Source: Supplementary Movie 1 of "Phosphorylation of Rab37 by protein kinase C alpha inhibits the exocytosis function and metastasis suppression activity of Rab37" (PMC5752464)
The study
The authors use the human lung cancer cell line PC-14 to ask whether PKCα affects the small GTPase Rab37, a regulator of vesicle transport, and its secreted cargo TIMP1.

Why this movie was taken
It belongs to a set of three comparing cells stably expressing FLAG-tagged wild-type Rab37 alone, with added PKCα, or with PKCα knocked down by siRNA. This one is probably the first, without PKCα manipulation. Green is GFP-TIMP1, transfected about 24 h before imaging; Rab37 itself is not fluorescent here. Imaging is by total internal reflection fluorescence (TIRF), which shows labelled vesicles close to the plasma membrane. Single panel; printed clock runs from 00:00.003 to 02:58.003 (read as min:s), with distinct frames about 1 s apart. Scale bar 20 µm.

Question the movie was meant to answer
How do GFP-TIMP1-containing vesicles behave over time near the plasma membrane in these cells?

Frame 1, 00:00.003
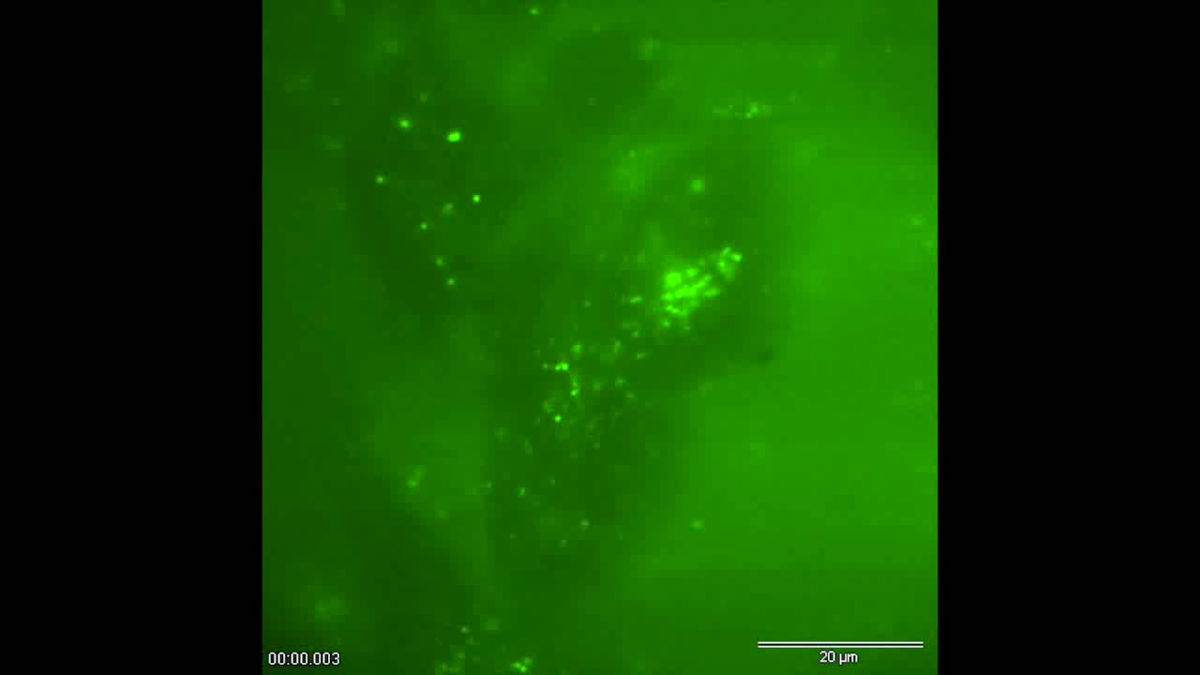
These lung cancer cells are making and exporting TIMP1, a secreted inhibitor of matrix metalloproteinases. Like other secretory proteins, TIMP1 enters the ER, passes through the Golgi and is packed into carriers that motors move along microtubules to the cell surface. In its GTP-bound form, Rab37 is thought to help these carriers reach, dock and fuse with the plasma membrane. The experiment asks whether PKCα alters this step. GFP-TIMP1 marks only the cargo, so Rab37's presence on any vesicle is inferred.

At the start, the cargo is already packaged and unevenly distributed. One cell holds a crowded cluster about 10 µm long, with individual carriers still discernible, and smaller puncta trail away from it through the same darker cell area. The cluster is probably a Golgi-proximal pool or a store of vesicles near the membrane; if it is Golgi, the illumination reaches deeper than ideal TIRF. A neighbouring cell has only a handful of bright, well-separated vesicles, suggesting different expression or cargo load. The diffuse signal between cells may include released GFP-TIMP1, but out-of-focus light or medium fluorescence could also produce it. A single frame cannot separate moving, docked and fusing vesicles; the following seconds must do that.

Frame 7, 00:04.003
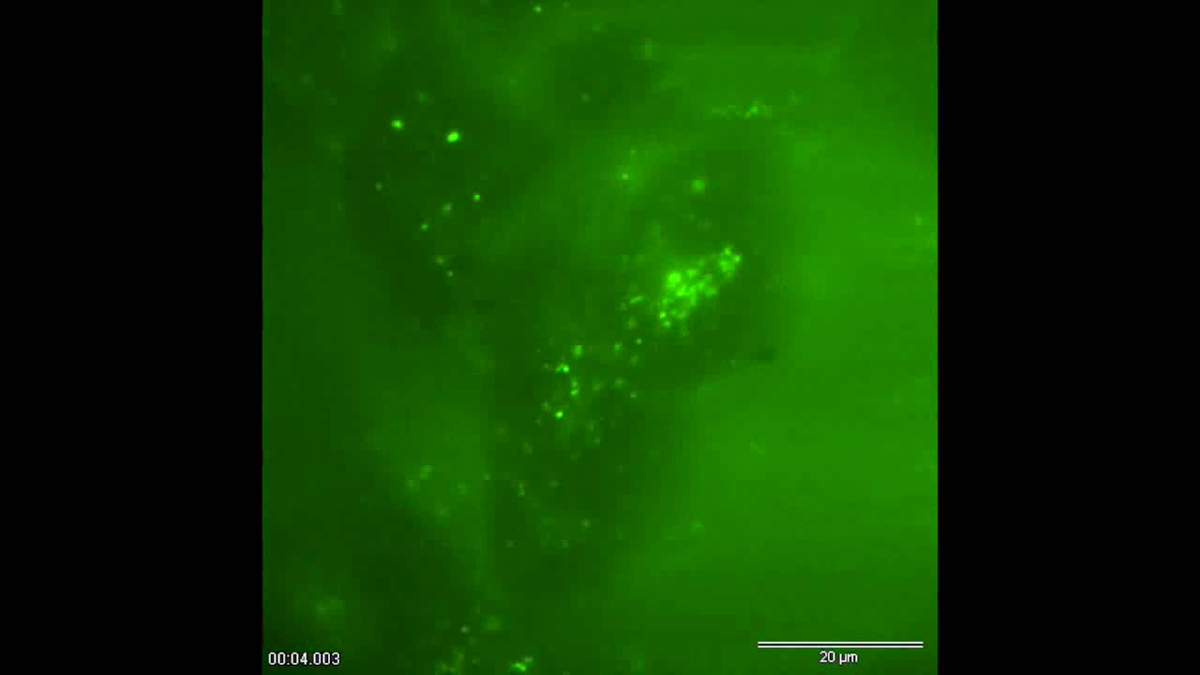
Over these four seconds the TIMP1 carriers behave as a mixed population, some held in place and others making short moves. In the sparsely loaded cell, the largest vesicle and several smaller ones barely shift, while three of their neighbours each move just under 1 µm in different directions, so drift of the whole cell or stage cannot explain it. Two of these moves fall mostly in the second half of the interval. That stop-and-go pattern fits brief motor-driven runs between tethered pauses, though constrained diffusion could cover the same distance.

One of the moving vesicles also fades markedly. It probably left the illuminated layer, or lost some cargo; without a spreading cloud of GFP-TIMP1, I would not call it fusion. In the heavily loaded cell, carriers rearrange within the cluster while its outline holds, suggesting a retained pool rather than bulk discharge. The diffuse signal dims slightly, so it gives no evidence of accumulating secreted TIMP1; bleaching could contribute.

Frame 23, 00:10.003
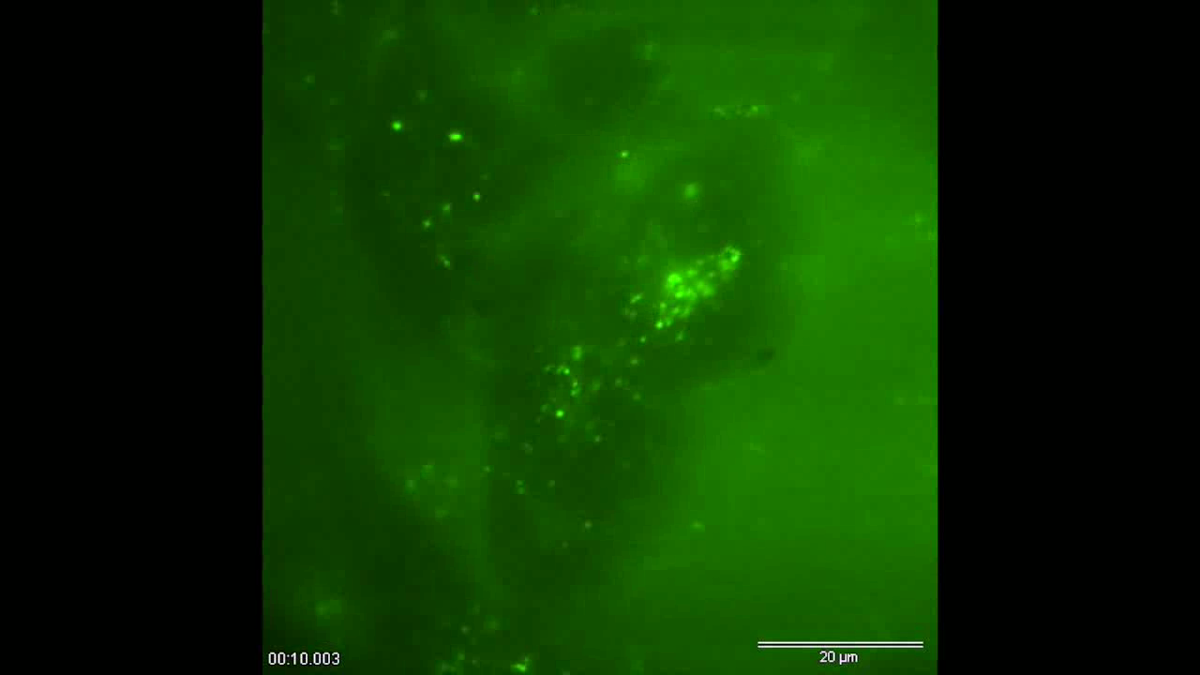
Alongside the short local shifts seen earlier, a TIMP1 carrier now travels farther, and its depth seems to change as it goes. Near the margin of the heavily loaded cell, one punctum blurs and weakens around 6 s, is sharp again about 2 µm away by 8 s and a little farther on at 10 s. It can be followed in every frame, 2 s apart, so a second carrier taking its place is unlikely. It averaged roughly 0.45 µm/s, compatible with a microtubule run, with pauses, that dipped away from the membrane and returned. Fading alone is therefore a poor sign of fusion.

A larger, softer-edged carrier creeps about 1 µm toward the cluster, mostly late, showing that traffic is not purely outward. In the sparse cell, two small carriers converge until they nearly overlap, which could be contact or crossing at different depths, while the brightest ones stay nearly fixed, probably tethered. The cluster reshuffles along its lower edge but keeps its form, with no clear release burst.

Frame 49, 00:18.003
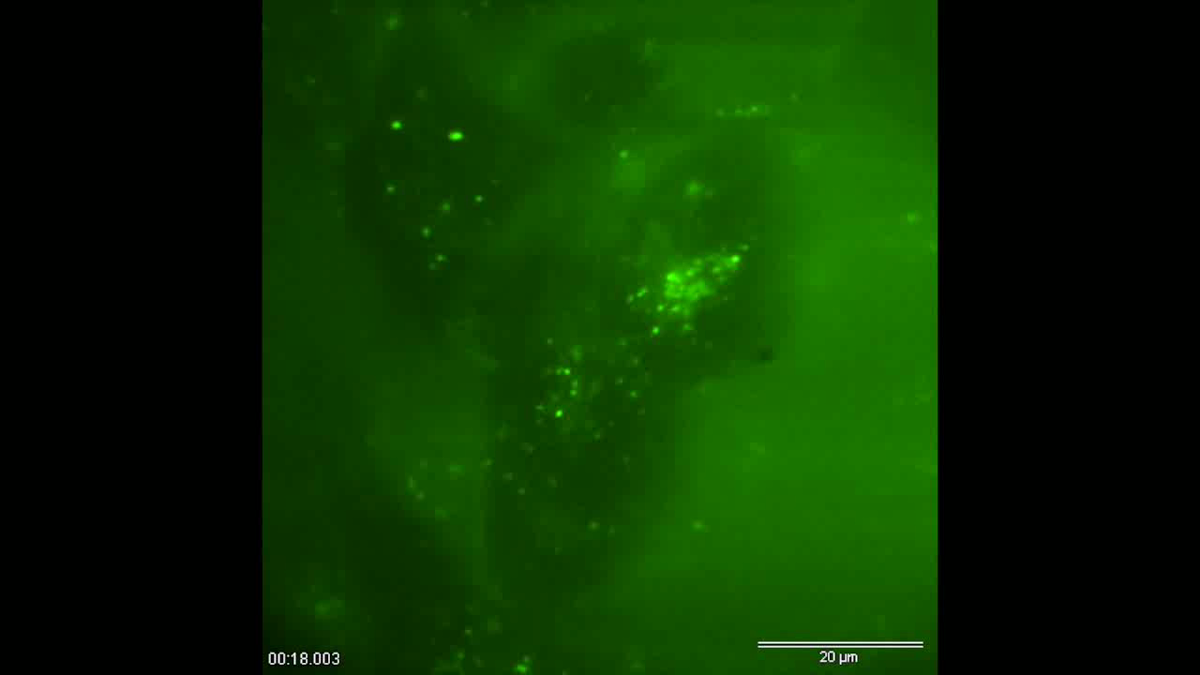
Docking near the membrane still looks reversible, and most TIMP1 carriers are waiting rather than discharging. In the sparse cell, the two carriers that had nearly merged stay together until about 16 s, then appear as distinct puncta roughly 1 µm apart by 18 s. This favours brief contact or overlap in depth over fusion with each other. A nearby faint carrier becomes clearer from about 12 s as it shifts slightly, probably entering the illuminated layer. Another moves about 1 µm, while the two brightest remain in place, consistent with stable tethering.

In the heavily loaded cell, the main pool keeps its position while its margins loosen. One bright carrier becomes isolated at the lower edge, mainly after 12 s, and the compact group at the far tip spreads into separate puncta. A small carrier just beyond the lower edge fades after about 16 s without a visible spreading cloud, so retreat or movement out of view is as plausible as secretion. Net export cannot be judged from these rearrangements.

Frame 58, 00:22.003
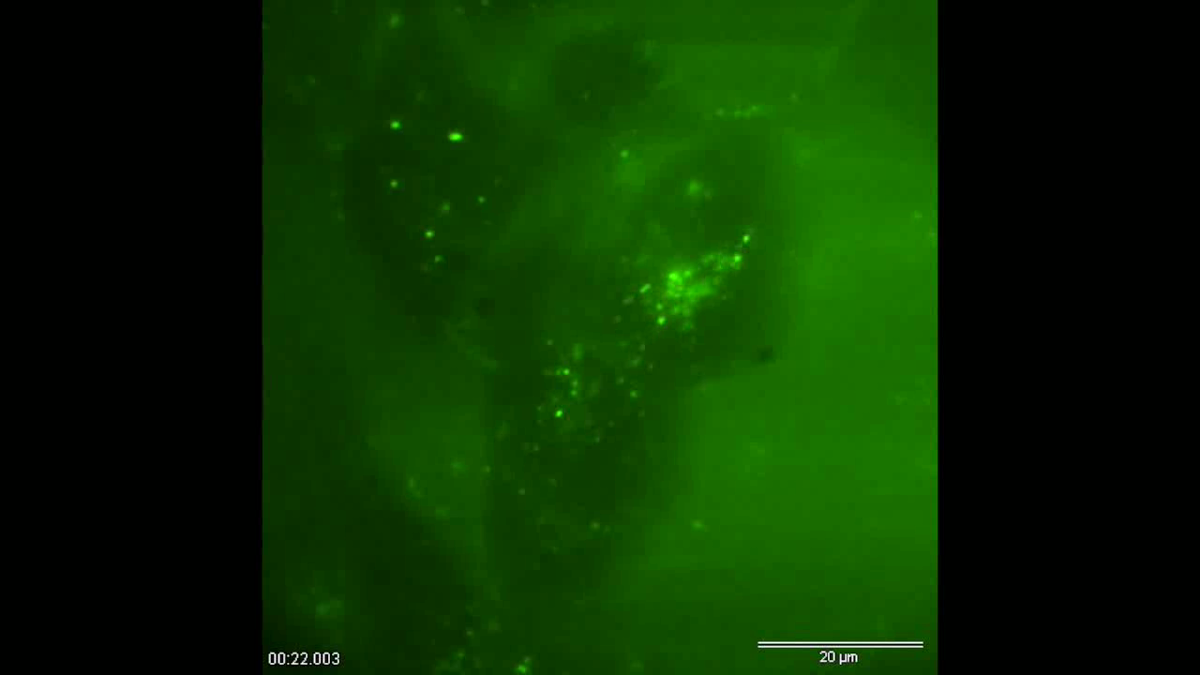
Single TIMP1 carriers are now moving in opposite directions at the two margins of the crowded pool, so the pool probably exchanges carriers rather than only feeding the surface. At its far tip, a faint punctum advances about 1 µm outward, mostly by 20 s, and sharpens; most likely a carrier entered the bright evanescent layer near the membrane and then slowed. The carrier that had become isolated at the lower edge moves about 1.4 µm back toward the pool, so its separation was not a committed step toward export. Microtubule motors could drive both moves, though tracks are not visible.

In the sparse cell, one carrier stays put until 20 s and then shifts about 0.7 µm, again stop-and-go. The recently separated pair drifts farther apart as the dimmer partner fades, further weakening the idea that they had fused together. The two brightest carriers remain fixed. No spreading cloud marks fusion with the membrane.

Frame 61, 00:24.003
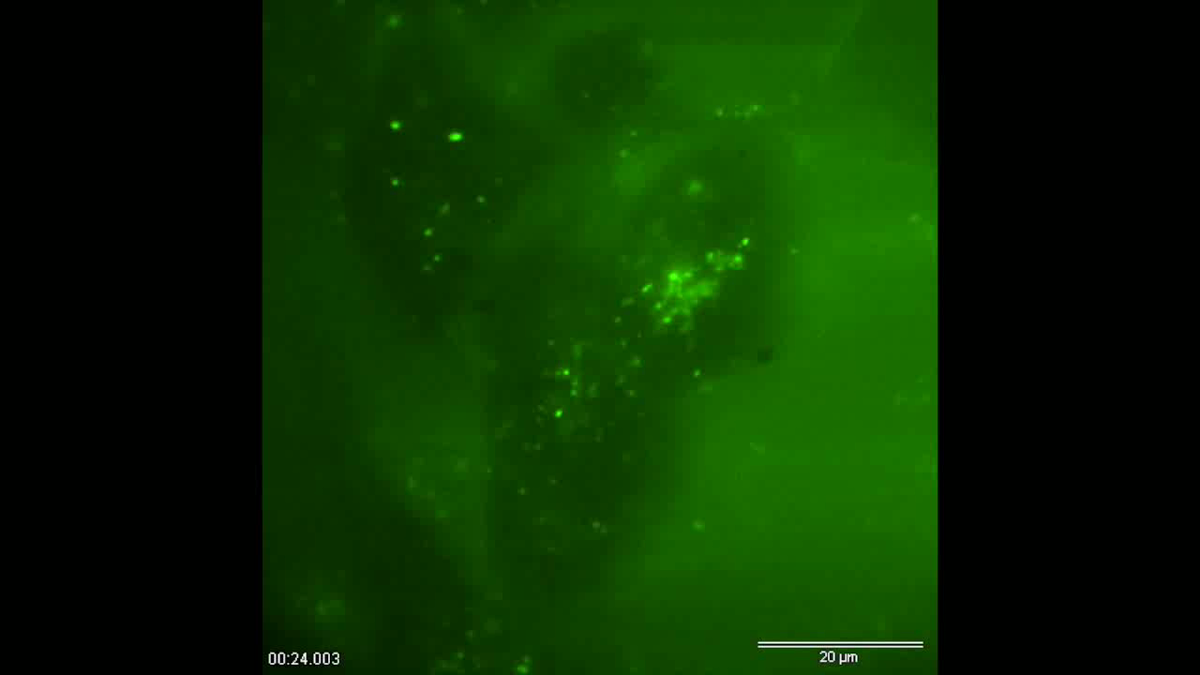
TIMP1 carriers now appear at the periphery of the heavily loaded cell, away from the crowded pool, so vesicles may be reaching the membrane at dispersed sites. A distinct punctum arises near the lower cell margin, about 6 µm from the pool, with a fainter smear beside it; a weaker one appears a similar distance beyond the far tip. A direct run from the pool within two seconds would need about 3 µm/s, fast for a microtubule motor, so these carriers more likely rose from deeper cytoplasm into the evanescent layer. The smear could be a second carrier or the trace of a move; it is not enough to call fusion.

The pool itself keeps exchanging material at short range. The lower-edge carrier moves roughly another 0.7 µm into it and dims, while the far-tip carrier slips back about 0.5 µm, so its outward step was not sustained. In the sparse cell, the two brightest carriers remain fixed, still consistent with tethering.

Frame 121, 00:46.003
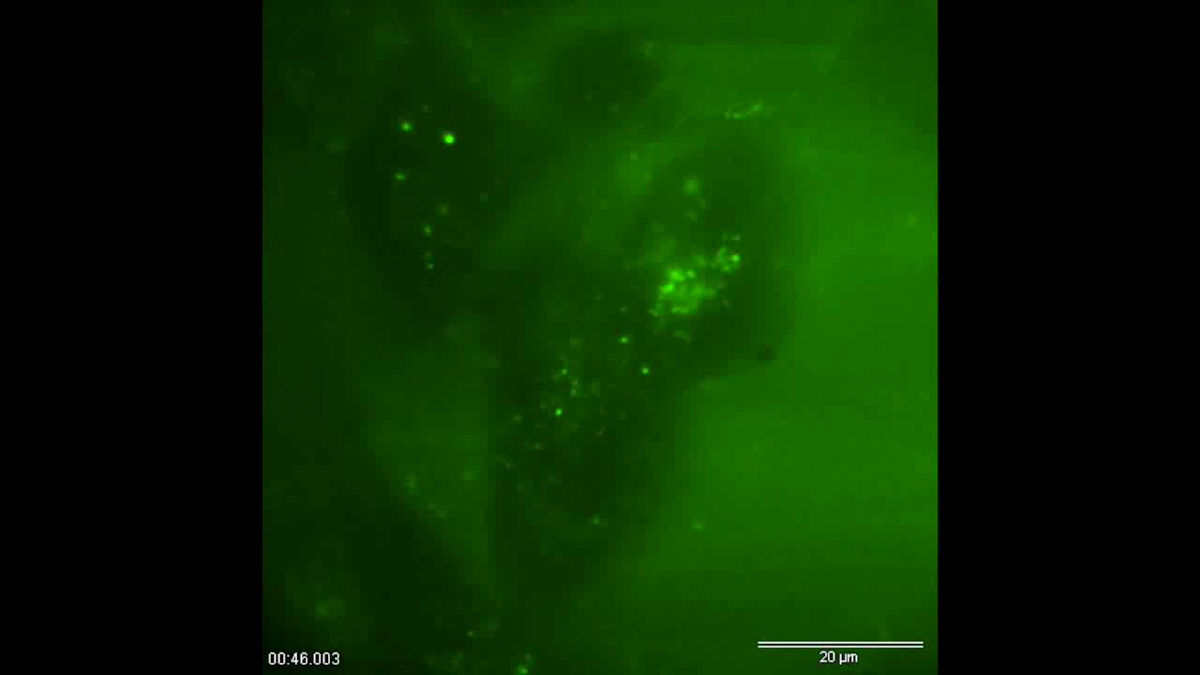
The TIMP1 carriers near the membrane are turning over while the pool that may supply them stays in place. The two peripheral puncta seen at 24 s are gone by 30 s, so those visits were brief, and the near-side trail thins by 34 s. Two compact, bright carriers then appear 5 to 7 µm from the pool between 42 and 46 s. Direct runs from its edge would need about 1.5 µm/s, possible for microtubule motors, but ascent from deeper cytoplasm is equally likely. At the far tip, the outlying carrier is lost and the rest gather more tightly.

In the sparse cell, the two brightest carriers creep toward each other, closing their gap from about 7.5 µm to under 6 µm, which drift of the cell cannot explain, and one dims. So slow and steady an approach fits neither a free motor run nor a rigid tether; they are probably held loosely, perhaps in cortical actin. A bright carrier in the trail below the pool has stayed within about 1 µm since the start, a better candidate for stable tethering. No spreading cloud identifies secretion among the disappearances.

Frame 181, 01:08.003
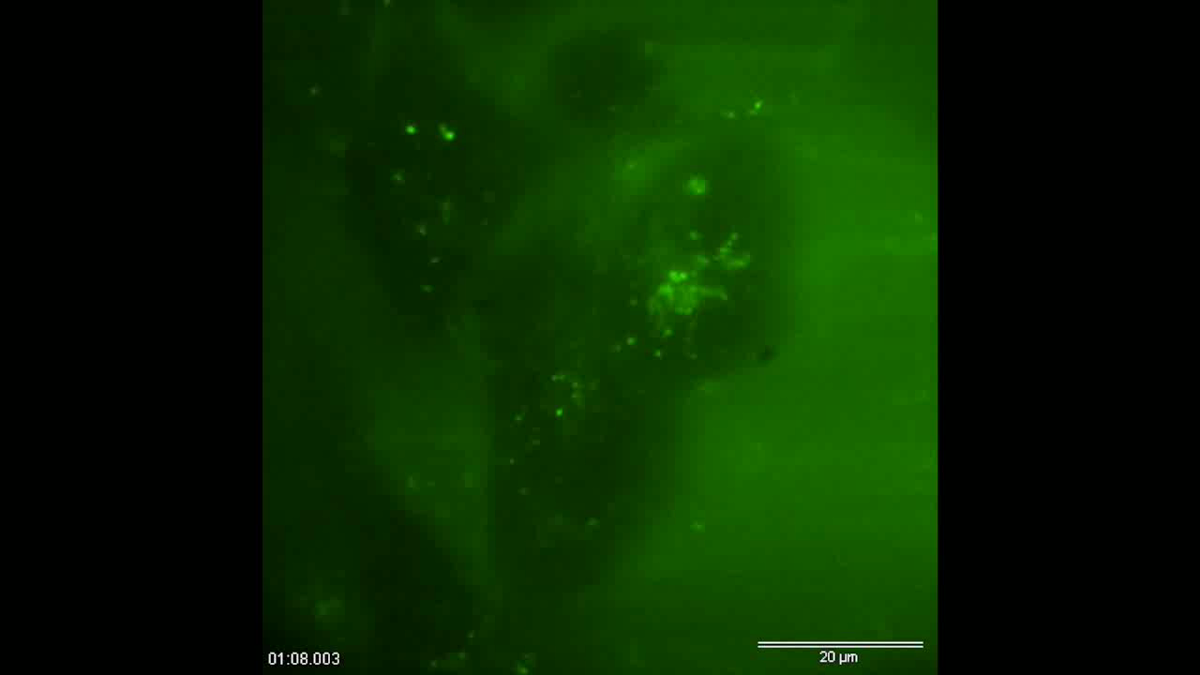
TIMP1 cargo is passing between compartments inside the cell. At about 52 s a soft mass gathers at the upper edge of the pool, then stretches toward the soft body above it at roughly 0.6 µm/s. By 58 s a faint strand and a compact carrier hang below the body. Between 60 and 62 s a bright carrier meets the body; their outlines merge by 64 s and the body's signal rises by about half and stays up to 68 s. Delivery of cargo into the body, by fusion or brief contact, would explain this sequence better than the body simply nearing the membrane, though close apposition is not excluded.

Part of the pool now looks more like connected membrane than a heap of vesicles. From about 56 s its far side narrows into an arm several µm long, and by 68 s the tight tip group has opened into a chain beside a curved strand. Tubules drawn out along microtubules would look like this, favouring a Golgi or endosomal contribution, although lined-up carriers could mimic it.

One of the two carriers that appeared by 46 s moves about 2.5 µm back toward the pool, mostly by 60 s. In the sparse cell, the brightest carrier becomes a doublet from 64 s, by arrival or separation. The bright trail carrier stays put, strengthening its case for stable tethering.

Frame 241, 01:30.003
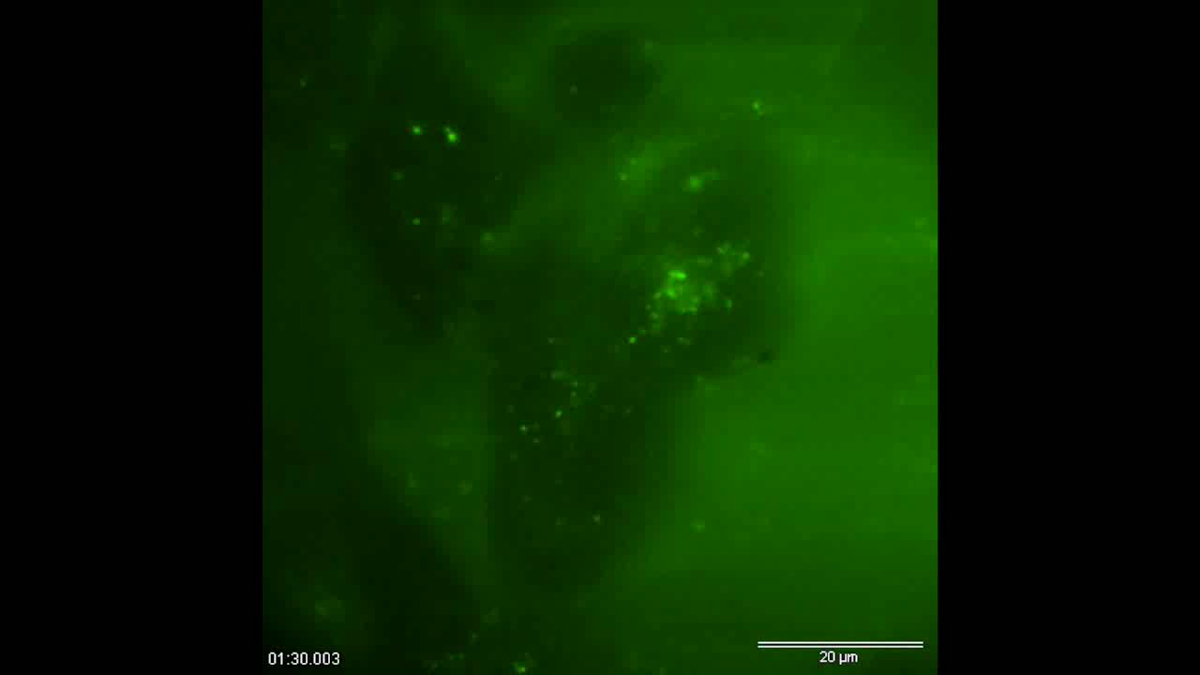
The connected-looking part of the TIMP1 pool proves short-lived and breaks up into separate carriers. The arm on its far side is still clear at 72 s, weakens by 76 s and is lost as an arm by about 82 s; by 90 s a few puncta lie there instead. The tip strand curls into a loop around 72 to 82 s, then also ends as scattered puncta, and a beaded row forms along the pool's near side. Tubules that retract or pinch into vesicles would do this, as Golgi or endosomal tubules do in other cells, but lined-up carriers dispersing is not excluded, and no single scission is resolved.

The soft body above the pool extends a side lobe by 76 to 78 s, then dims, probably by tubulating or moving deeper. In the sparse cell, the two brightest carriers shift about 0.5 µm in the same direction, so slow cell drift may contribute, while several smaller ones vanish. The carrier below the pool stays put but dims. No spreading cloud marks secretion.

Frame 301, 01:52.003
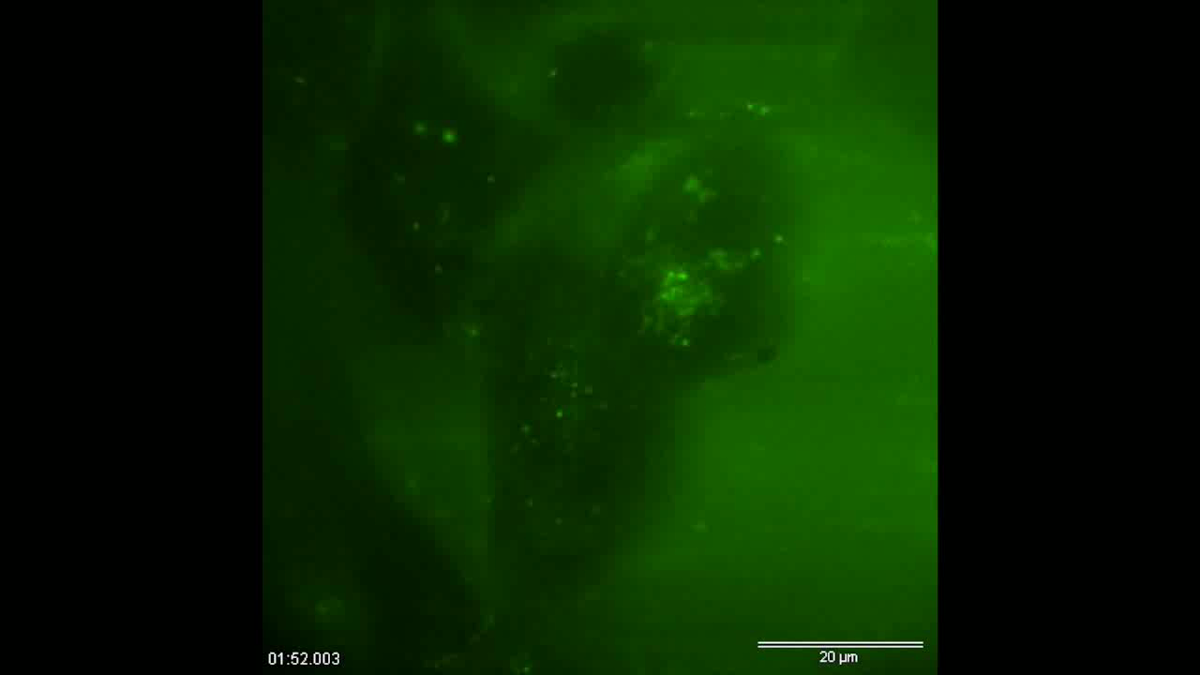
A TIMP1 carrier now makes a sustained outward trip from the pool, where earlier outward steps had reversed. It lies at the end of the tip group at 98 s, lingers until about 104 s, then moves on at roughly 0.35 µm/s, ending about 3.5 µm away near the cell margin. Intermittent microtubule transport would fit. It remains a compact punctum at 112 s, so it has approached the surface without visible fusion.

Two other carriers end abruptly. The bright carrier at the end of the near-side beaded row holds its place, then is lost between 94 and 96 s. In the sparse cell, a carrier appears at the edge, drifts about 1 µm, is sharpest at 108 s and is almost gone at 110 s. Losses this sudden suit fusion better than the slow fades seen before, but no cloud surrounds either site in the next frame, 2 s later, and a quick retreat would look the same.

The tip group again looks like a connected arm by 102 s, so membrane there probably extends and breaks up repeatedly, though aligned vesicles remain possible. The soft body above divides into two lobes. In the sparse cell, the gap within the brightest pair has closed to about 3.6 µm, half its width at 24 s, so at least one of them creeps steadily and is not tethered to a fixed site.

